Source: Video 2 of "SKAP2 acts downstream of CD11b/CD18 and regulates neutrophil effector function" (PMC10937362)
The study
The authors use human NB4 promyelocytic leukaemia cells, matured into neutrophil-like cells with all-trans retinoic acid for 7 days, and knock out genes with CRISPR-Cas9 to test what the adaptor protein SKAP2 does in neutrophil functions that involve the integrin CD11b/CD18.

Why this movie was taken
It is the control (NB4 CRISPR scrambled, Scr) for the live phagocytosis assay, to be compared with SKAP2 knockout cells. Cells were mixed with unopsonized zymosan (yeast particles) labelled with FITC (green) and filmed by confocal microscopy in a chamber slide. The grey image appears to be transmitted light, with no separate cell label. Single panel. Stated timing is one image every 12 s for 2 h; the file has 353 frames, which at 12 s would be only about 70 min, so the true span is unsure. No clock is printed. Scale bar 25 µm.

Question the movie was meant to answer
How do control cells interact with unopsonized zymosan particles over time, and do they take them up?

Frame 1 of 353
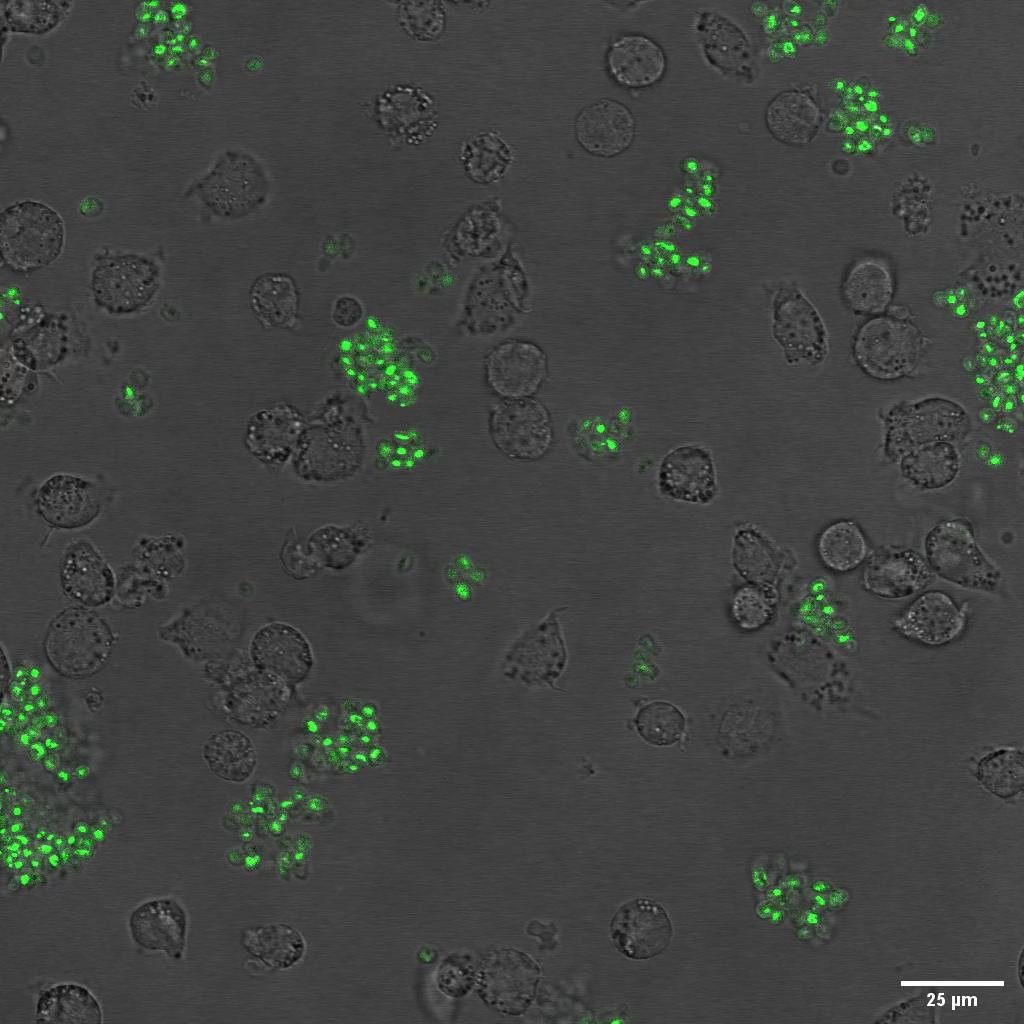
These are NB4 leukaemia cells that retinoic acid has pushed toward a neutrophil-like state, mixed with zymosan, the glucan- and mannan-rich wall of yeast. With no added antibody or complement coating, the particles must be recognised mainly through their own sugars. In neutrophils, Dectin-1 and the lectin site of CD11b/CD18 bind β-glucan. Signalling then activates the integrin and drives actin to push a phagocytic cup around the particle. SKAP2 is an adaptor in this integrin pathway, so these scrambled-guide cells should show what capture and uptake look like when it is present.

At the start, most zymosan is still outside the cells. The FITC-labelled particles, each about 3 µm, sit mostly in clumps, some wider than a 15 µm cell, so a cell would probably have to pull particles off piecemeal or spread over the clump. A few cells already touch clumps, but I see no clear cup or convincingly internal particle. The cells are mixed in state: many are round and seem weakly attached, others are spread or drawn out with pointed ends, which suggests adhesion and polarity, and several granular, lobulated bodies are probably dying. Uneven differentiation could contribute to this variety. Whether the polarised cells migrate, and toward zymosan, cannot be judged from one frame.

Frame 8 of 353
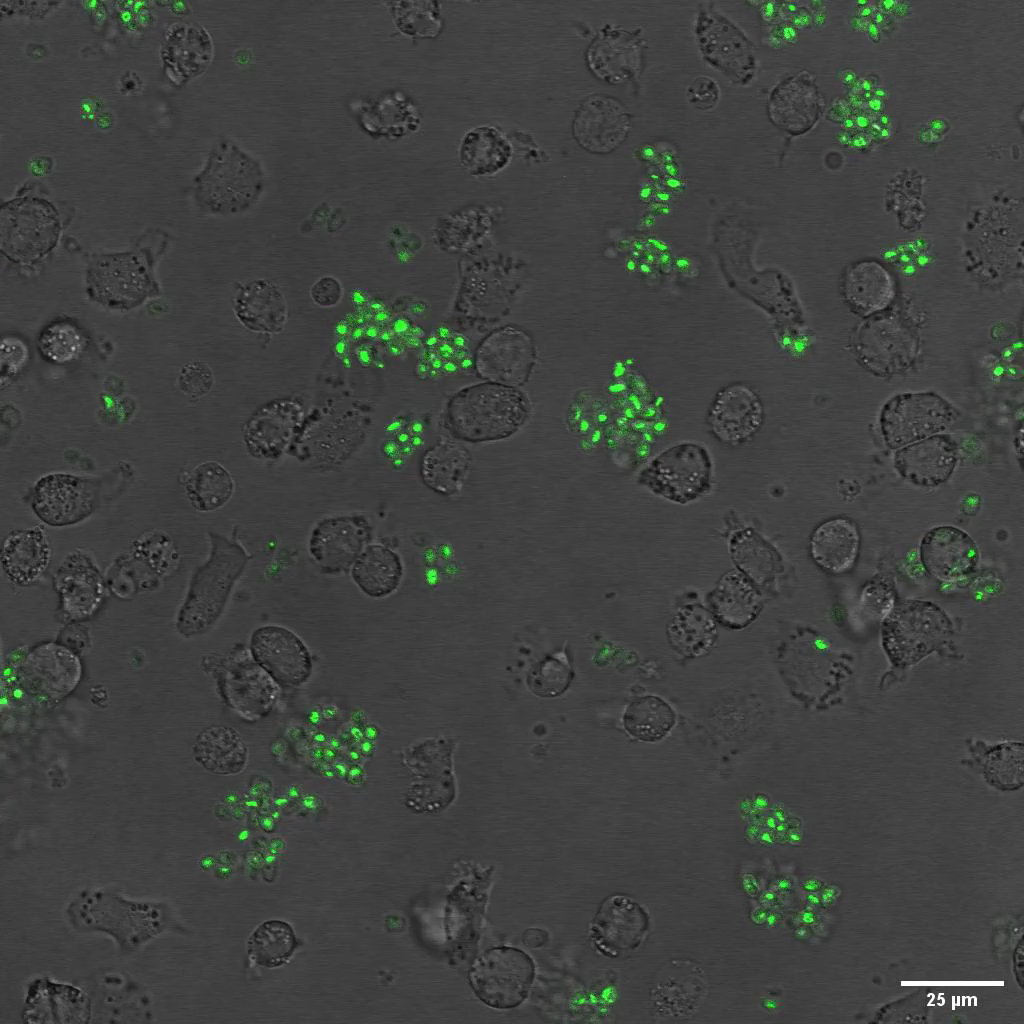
The cells are attaching and becoming polarised faster than they are taking up zymosan. Within seven frames, several rounded cells flatten or put out projections, and one compact cell becomes a long, curved body with a small group of particles at one end. Shape change this fast points to actin remodelling, probably with adhesion to the chamber floor, perhaps partly through CD11b/CD18. I cannot tell whether that end is a leading edge that caught the particles or a trailing one they stuck to.

Many contacts begin passively: whole clumps appear beside cells from one frame to the next, so particles are still settling. The large aggregates at the edges of the field blur and drop out of view from about frame 6, leaving an unfocused haze in place, so they are probably bobbing up and down on loose attachments rather than being taken apart. The persistent clumps beside cells are not visibly dismantled. One round cell now has a FITC-bright particle within its outline and others at its rim, making it the best candidate for uptake, though a particle lying above or below it could look the same.

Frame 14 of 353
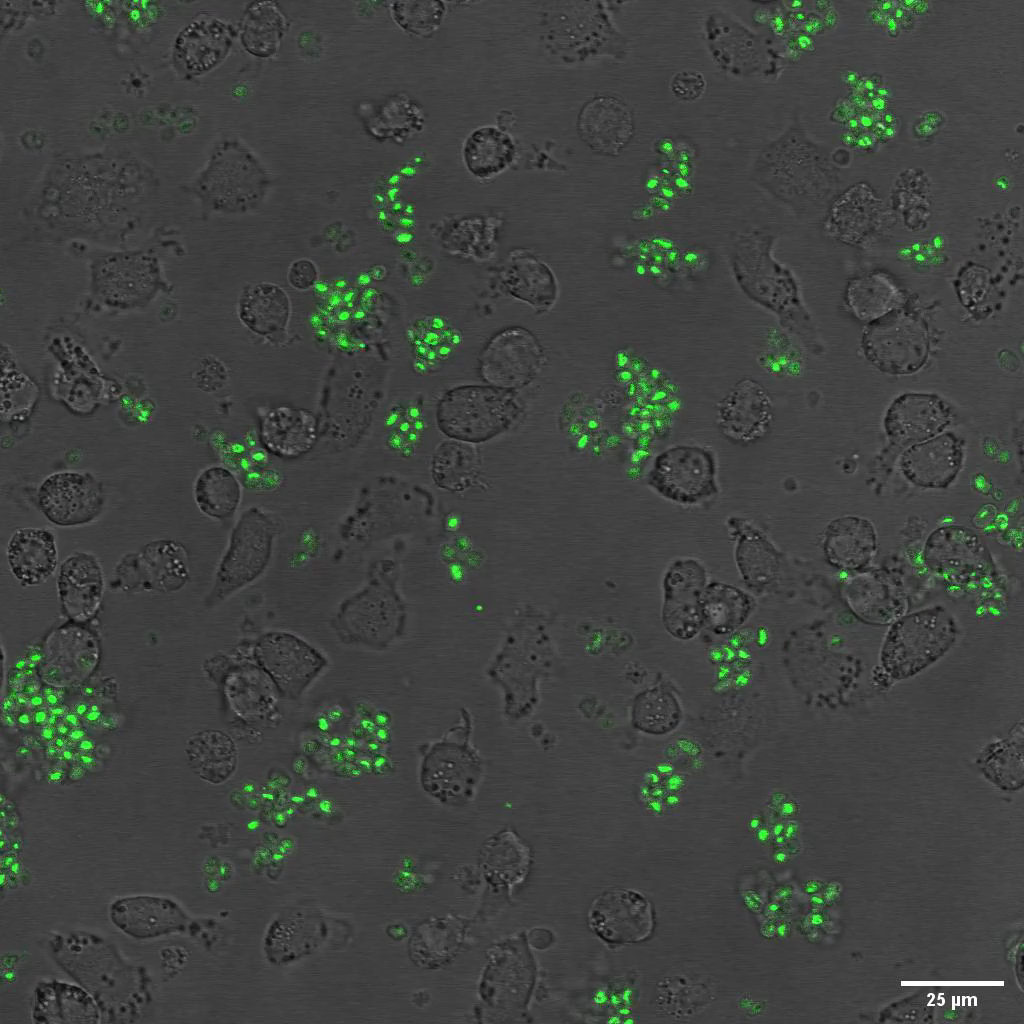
The cells are exploring the surface and touching zymosan, but contact is not yet turning into capture. A touching pair of rounded cells flattens and separates within about three frames, and one partner becomes very thin, as expected if adhesion lets actin-driven protrusions spread the membrane. The elongated cell near them swings its broad end toward a small particle group, comes close to it, then redirects within two frames and leaves the particles outside. That looks like a lamellipodium probing rather than a cup closing, although I cannot tell whether it sensed the zymosan or reached it by chance.

The long curved cell also separates from the particles at its end, so that contact was not a stable capture. The round uptake candidate gains particles around its rim, but the bright one within its outline is no longer distinct, which weakens the case for uptake, though a focus shift could hide it. Meanwhile, a large clump builds up beside another round cell, probably still by settling or drift.

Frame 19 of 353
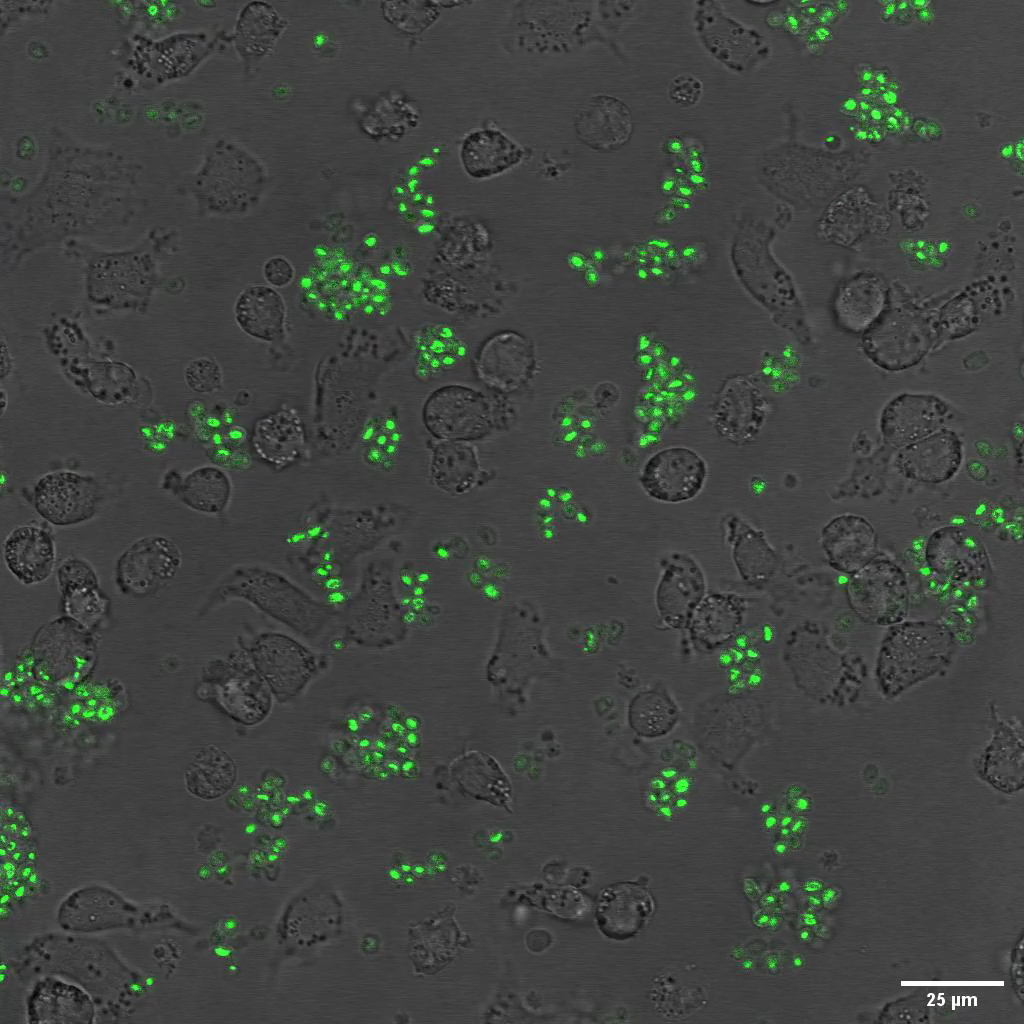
Some cells are now migrating rather than just changing shape. The elongated cell turns by roughly a right angle, bending first and then stretching toward a flat neighbour with a thin tail behind. A rounded cell spreads abruptly and shifts about 15 µm to lie against a granular, probably dying body. Another flattens and crawls to a round cell below the field's centre. At the stated frame rate, that first shift is about 15 µm/min, or 9 if the file spans two hours, both plausible for neutrophil-like amoeboid movement: actin pushes the front while myosin probably pulls in the rear. These paths end at other cells or debris, so nothing yet shows guidance by zymosan.

Several zymosan groups arrive within one frame beside the flat and elongated cells, too abruptly for the cells to have gathered them. No cup forms around them. The round uptake candidate keeps most particles at its rim; a bright spot just inside its outline could equally lie above or below it, so uptake remains unproven.

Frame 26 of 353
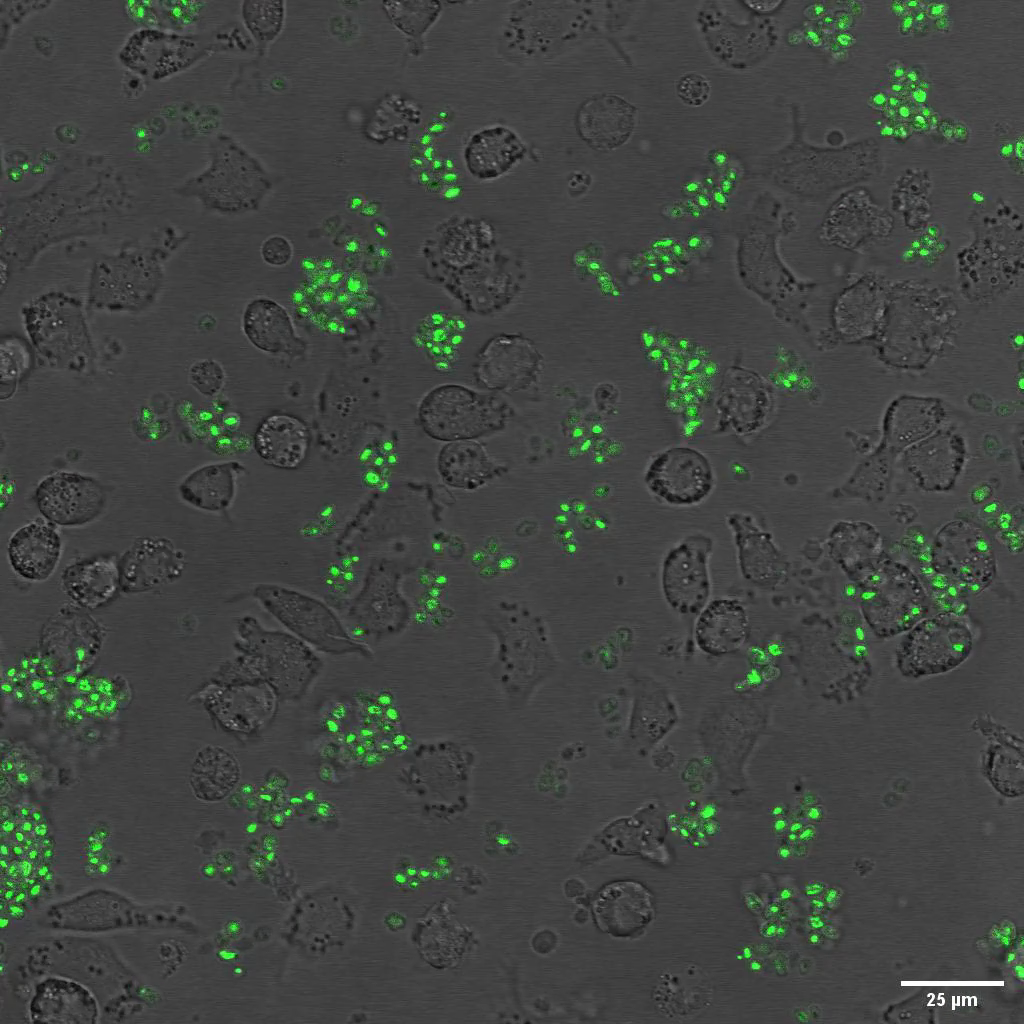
Capture now looks more likely in the crowded group on the right, where FITC-bright particles lie within the outlines of three neighbouring cells: the earlier round candidate, the cell beside it and the cell below. At frame 19 nearly all the particles sat around the candidate's rim; the cell beside it shows some within its outline from about frame 22, and the lowest cell has one by frame 26. Probably the cells are pulling single particles off this loose group and enclosing them by actin-driven membrane. Without a visible cup or a depth view, particles resting on or under the cells could look the same.

Elsewhere, contact still does not commit cells to uptake. The mobile cell against the granular body spreads to the edge of a large aggregate within about two frames, then pulls back and resettles beside the body, taking no visible particles. The flat cell below the centre crawls past its round neighbour and ends with its front at a zymosan clump, the clearest active approach so far, though one path does not show chemotaxis. Other rounded cells keep flattening, so adhesion is still spreading through the population.

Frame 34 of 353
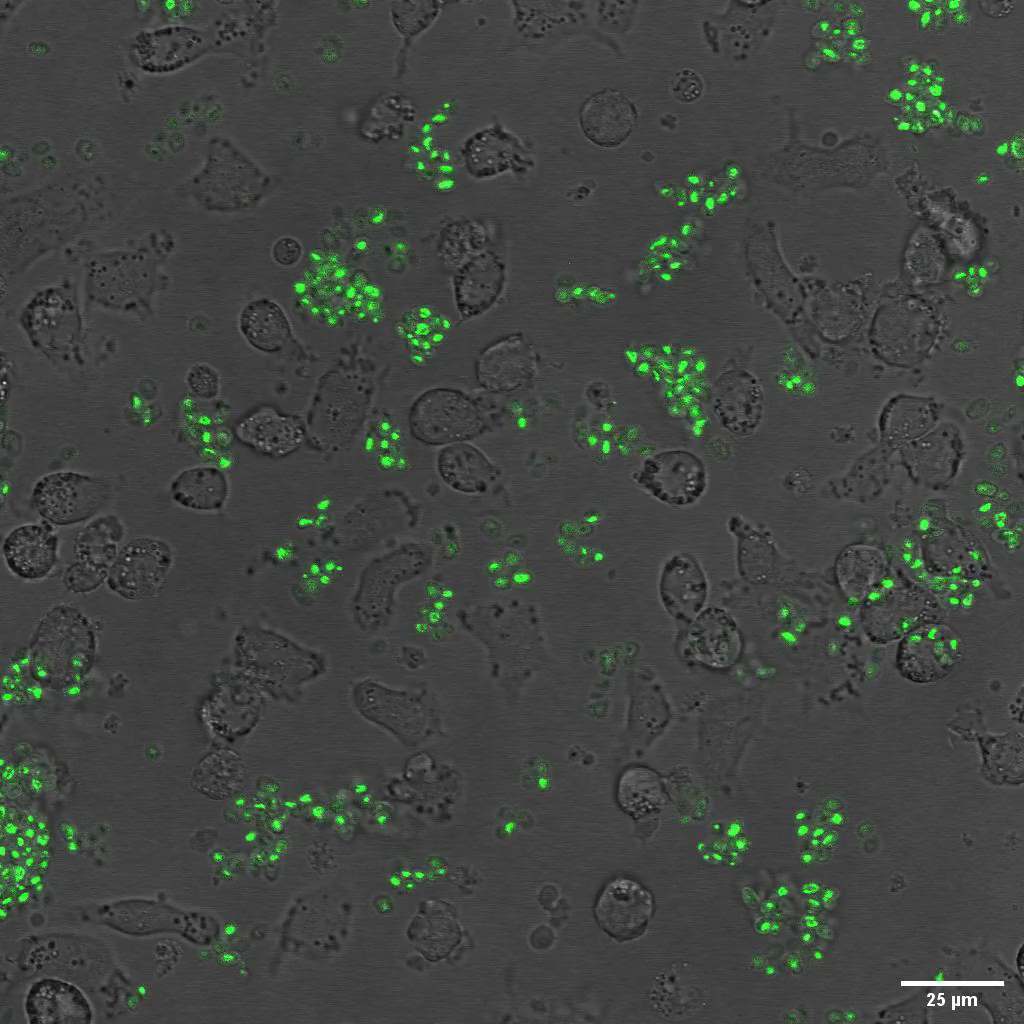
Migration is now fast, and one contact with zymosan looks like a capture while others end in release. The lower of two touching round cells, which began beside a loose group of about ten particles, stretches out to a few of them at frames 29–30. Two FITC-bright particles lie inside its outline by frames 31–33; it then rounds up at frame 34, leaving others outside and out of focus. That fits a protrusion closing over particles and pulling back, although the two are not clearly in view once it is round.

The elongated cell crawls roughly 30 µm, nearly 20 µm/min at the stated frame rate. As its broad front reaches the large clump, that clump flattens, shifts and merges with its neighbour, while nearby groups stay near their places. The advancing cell may have pushed it, though loose particles could also have slid. The cell stops with no visible load. The flat cell I called the clearest active approach retracts about 10 µm and rounds up, so that approach did not become capture.

In the crowded group, the lowest cell now shows several FITC-bright spots within its outline, up from one. This modestly strengthens the case for uptake, but particles above or below it remain possible.

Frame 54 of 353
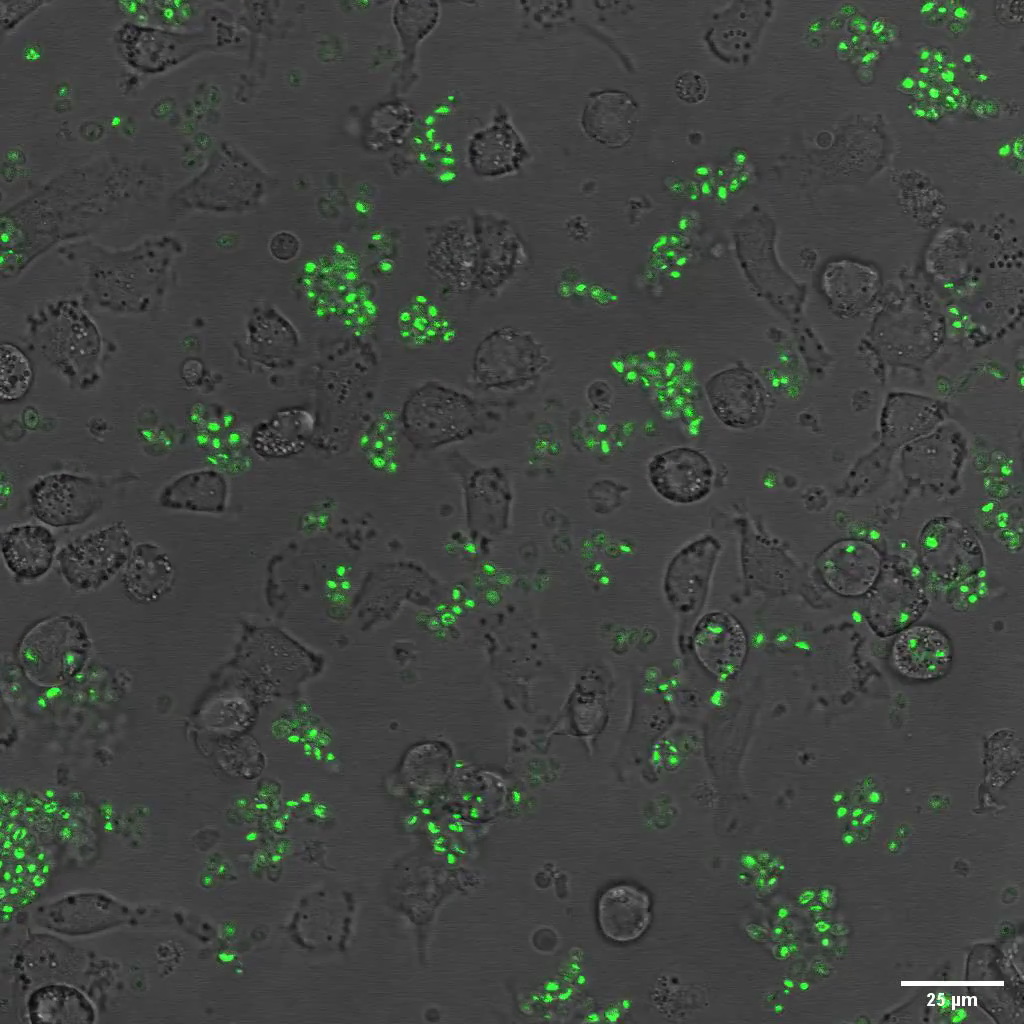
Uptake is now the likelier reading in several cells, after mostly touch-and-release contact. The lower of the two touching cells shows a FITC-bright particle at frames 35–36, now on the side away from where it had reached. By frames 41–43 this lies well within its outline, and from frame 44 more particles gather at the opposite rim. In the crowded group, the lowest cell rounds and lifts partly out of focus around frames 40–48, yet settles back with several spots within its outline. The round candidate and the smooth round cell above the group's middle now show clear ones too. A cell near the large aggregate has also gained some. Particles arriving in small numbers beside loose zymosan fit piecemeal engulfment, probably through Dectin-1 and CD11b/CD18 signalling to actin. Still, attachment above or below remains possible. FITC dims in acid, but human neutrophil phagosomes turn alkaline for 20–30 min after uptake of yeast (PMC4401748), so brightness cannot settle this.

Capture remains uneven: a cell leaving the central cluster stretches to a particle group, then pulls back with no visible load.

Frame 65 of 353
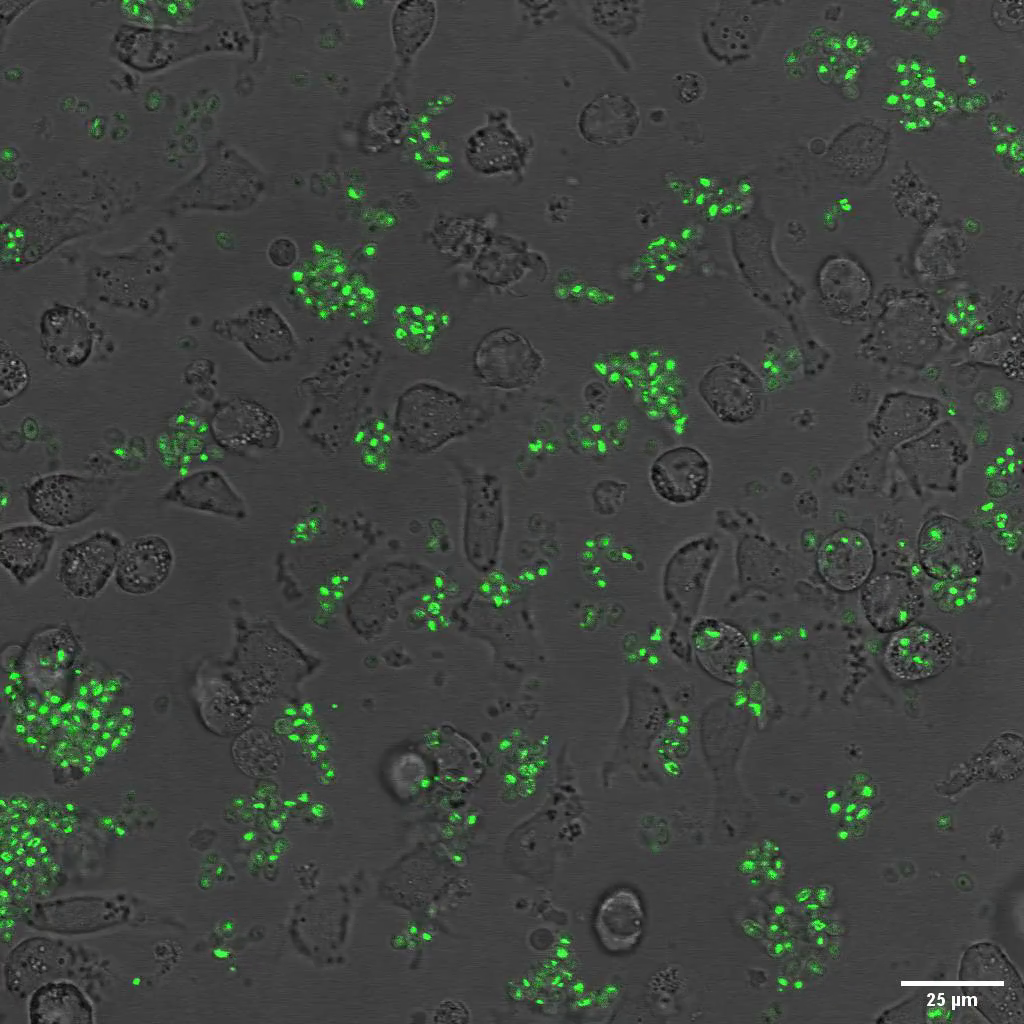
Uptake is holding in the crowded group, while migrating cells elsewhere push zymosan aside instead of taking it in. The lowest cell, the round candidate and its upper neighbour keep FITC-bright particles within their outlines, as does the lower of the nearby touching pair. This persistence favours engulfment or firm binding over chance overlap, but cannot separate the two.

A granular round cell crawls about 9 µm into a clump, which shifts a similar distance ahead of it and loosens. This supports mechanical pushing: binding there is probably too weak to stop the particles moving away before a cup forms. A spindle-shaped cell travels about 30 µm past another clump and flattens beyond it with no clear load.

Beside the large aggregate, a clump under one cell repeatedly leaves and regains focus while nearby zymosan stays sharp, so the clump itself probably moves vertically, either tugged by the cell or loosely tethered. That cell now shows fewer particles within its outline, weakening my earlier reading of uptake there.

